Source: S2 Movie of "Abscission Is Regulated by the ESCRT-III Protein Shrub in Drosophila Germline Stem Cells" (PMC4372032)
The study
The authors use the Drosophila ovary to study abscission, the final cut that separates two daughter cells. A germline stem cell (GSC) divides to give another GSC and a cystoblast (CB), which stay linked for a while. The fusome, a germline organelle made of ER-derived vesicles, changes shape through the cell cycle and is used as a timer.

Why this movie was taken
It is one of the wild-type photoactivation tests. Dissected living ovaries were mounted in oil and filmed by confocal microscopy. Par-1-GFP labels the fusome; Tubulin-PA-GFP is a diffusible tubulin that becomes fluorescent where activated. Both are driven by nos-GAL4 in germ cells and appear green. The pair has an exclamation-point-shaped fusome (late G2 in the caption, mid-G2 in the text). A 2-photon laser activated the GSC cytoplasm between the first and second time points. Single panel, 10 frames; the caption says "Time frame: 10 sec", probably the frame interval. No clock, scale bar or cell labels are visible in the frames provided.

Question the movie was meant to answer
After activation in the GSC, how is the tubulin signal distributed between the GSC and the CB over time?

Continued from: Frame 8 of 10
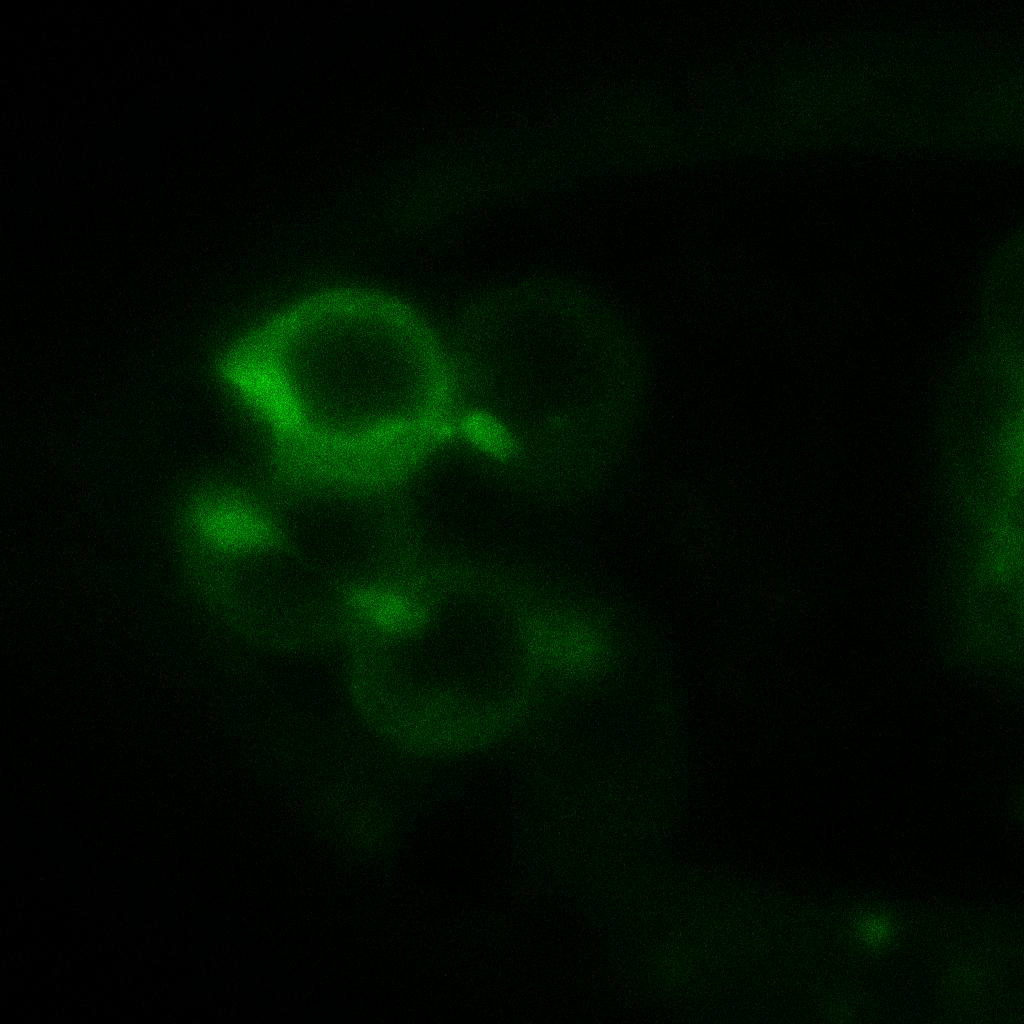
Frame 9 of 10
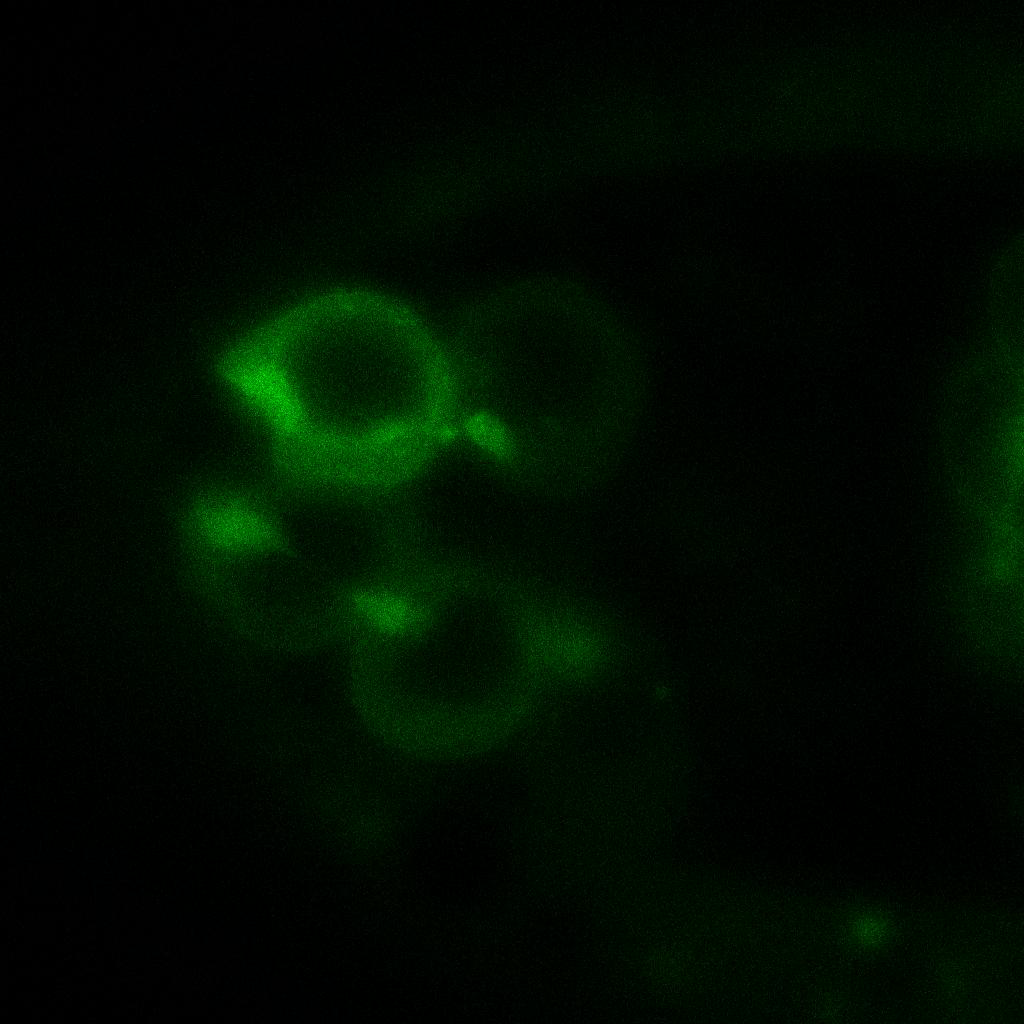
The GSC and the bulk of the CB have not visibly changed their tubulin sharing about seven intervals (probably 70 s) after the first post-activation frame: the GSC stays bright, and most of the CB remains a faint rim around its dark nucleus. Even a slow channel would have had longer to build up signal in the CB, so the persistent difference further limits how leaky the link could be. It doesn't show when the link closed, since the pair already behaved this way at the first post-activation time point.

The haze along the contact is stronger and now forms a shoulder beside the GSC's edge, away from the line joining the dot to the CB's fusome mass. The CB cytoplasm beyond it has not risen, so a bulge or slant of the GSC surface coming into focus still explains it better than tubulin inside the CB, though a membrane marker would be needed to be certain.

The GSC's fusome thread still runs beneath the nucleus to the Par-1-GFP dot, and a dim gap again separates the dot from a somewhat dimmer CB mass. The closer spacing in the last frame has not progressed, which supports focal variation over rejoining. The CB's speck is fainter but still detectable, a little nearer the GSC, as expected of a moving particle that is leaving focus.

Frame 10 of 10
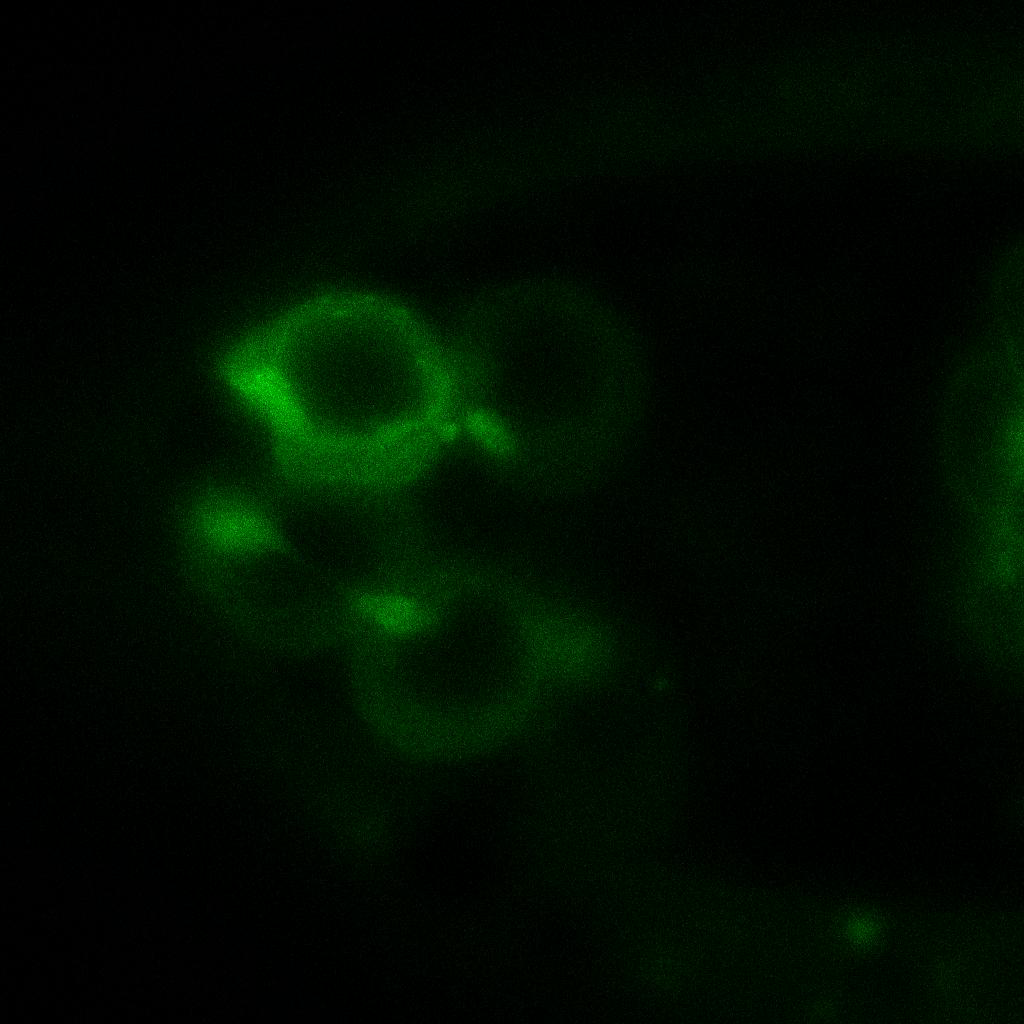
The GSC ends the movie with its activated tubulin still confined, about eight intervals (probably 80 s) after the first post-activation frame. Its cytoplasm is slightly dimmer in places but level overall, and the CB rim away from the contact has not gained measurably. The shoulder along the contact has grown further as the GSC's edge has advanced toward the CB. Because it stays local, it is probably GSC cytoplasm entering the focal plane, but a small leak there cannot be wholly excluded. The two cells therefore act as separate compartments for tubulin throughout the observed period.

The GSC's fusome body is now about a quarter brighter than just after activation while neighbouring fusomes are not, which favours Par-1-GFP recovering on it, with a contribution from tubulin or focus possible.

The Par-1-GFP dot is now a rounder body at the end of the GSC's fusome thread, with a dim gap before the CB's mass. It is probably the midbody, which Par-1-GFP also marks and which the GSC inherits after abscission [PMC8489027]. The fusome pieces still line up across the boundary, so their alignment does not mean that the cytoplasm is shared. Completed abscission before activation is the simplest explanation. A channel plugged by midbody or fusome material could also stop tubulin, however, and this movie cannot show the membrane cut itself or when it happened. In the study's companion open-link pair, which also has a dot and an exclamation-point fusome, the CB brightened by about 40% over the same time; fusome shape alone therefore does not reveal whether the link is open.

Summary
A GSC and its CB daughter stay linked after mitosis, and their shared cytoplasm closes only later, in G2 of the next cell cycle [PMC4312039]. Before activation (frame 1, 0 s), the GSC holds a fusome body and a thin thread that leads to a Par-1-GFP dot at the boundary. A separate-looking mass lies in the CB, as expected for a fusome nearly or already divided. Both cytoplasms are faint.

By frame 2 (probably 10 s), photoactivated tubulin fills the GSC cytoplasm around its darker nucleus. It stays there at an almost constant level through frame 10 (probably 90 s, about 80 s after the first post-activation frame). Most of the CB remains a faint rim that gains nothing measurable after frame 2. From frame 8, a haze grows along the contact beside the fusome link as the GSC's edge shifts toward the CB; it stays local, so it is probably GSC cytoplasm entering the focal plane. The GSC's fusome body dims at activation, then brightens by about a quarter. The dot and CB mass stay aligned across a persistent gap. The cells thus behave as separate cytoplasmic compartments, while their fusome pieces still mark the former link.

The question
The tubulin signal stays almost entirely in the GSC. Frame 1 gives the baseline, and frames 2–10 show the lasting difference, with frames 3, 6, 8 and 10 most useful. The companion S1 pair shows that the test can detect an open link: there the GSC falls by nearly a fifth and the CB rim rises by about 40% over the same eight intervals, while here neither changes overall. The movie answers the deeper question, whether abscission is complete, only partly. A cut link is the simplest explanation, but a plugged channel or leakage below the noise would look similar, and the late contact haze leaves a small uncertainty. Closure was apparently already in place at the first post-activation frame, so the movie doesn't show when it happened. One pair over about 80 s also cannot show how general this is.

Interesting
1. The Par-1-GFP dot stays at the end of the GSC's thread, separated from the CB's mass by a gap in every frame. It is probably the midbody, which Par-1-GFP marks and which female GSCs inherit after abscission [PMC8489027]. A similar dot is present in the open-link S1 pair, so the dot and the exclamation-point shape do not by themselves show that the link is shut. I am sure of its position and fairly confident of its identity. Membrane and midbody markers, or electron microscopy, would test this.

2. The GSC's fusome body recovers steadily, about 25% from frame 2 to frame 10, while the rest of the GSC stays level and neighbouring fusomes do not brighten. Par-1-GFP may be exchanging between the cytoplasm and a fusome bleached by the activation laser. Tubulin gathering near the fusome, or focus, could add to it. The rise is clear, but its cause is not. Separating the markers by colour, and bleaching the fusome without activating tubulin, would tell.

3. A haze builds along the GSC–CB contact in frames 8–10, away from the fusome link, without the rest of the CB brightening. A tilted or bulging GSC surface is the likeliest cause; a slow local leak is the alternative. My confidence is moderate. A membrane marker, z-stacks and a longer recording would decide it.

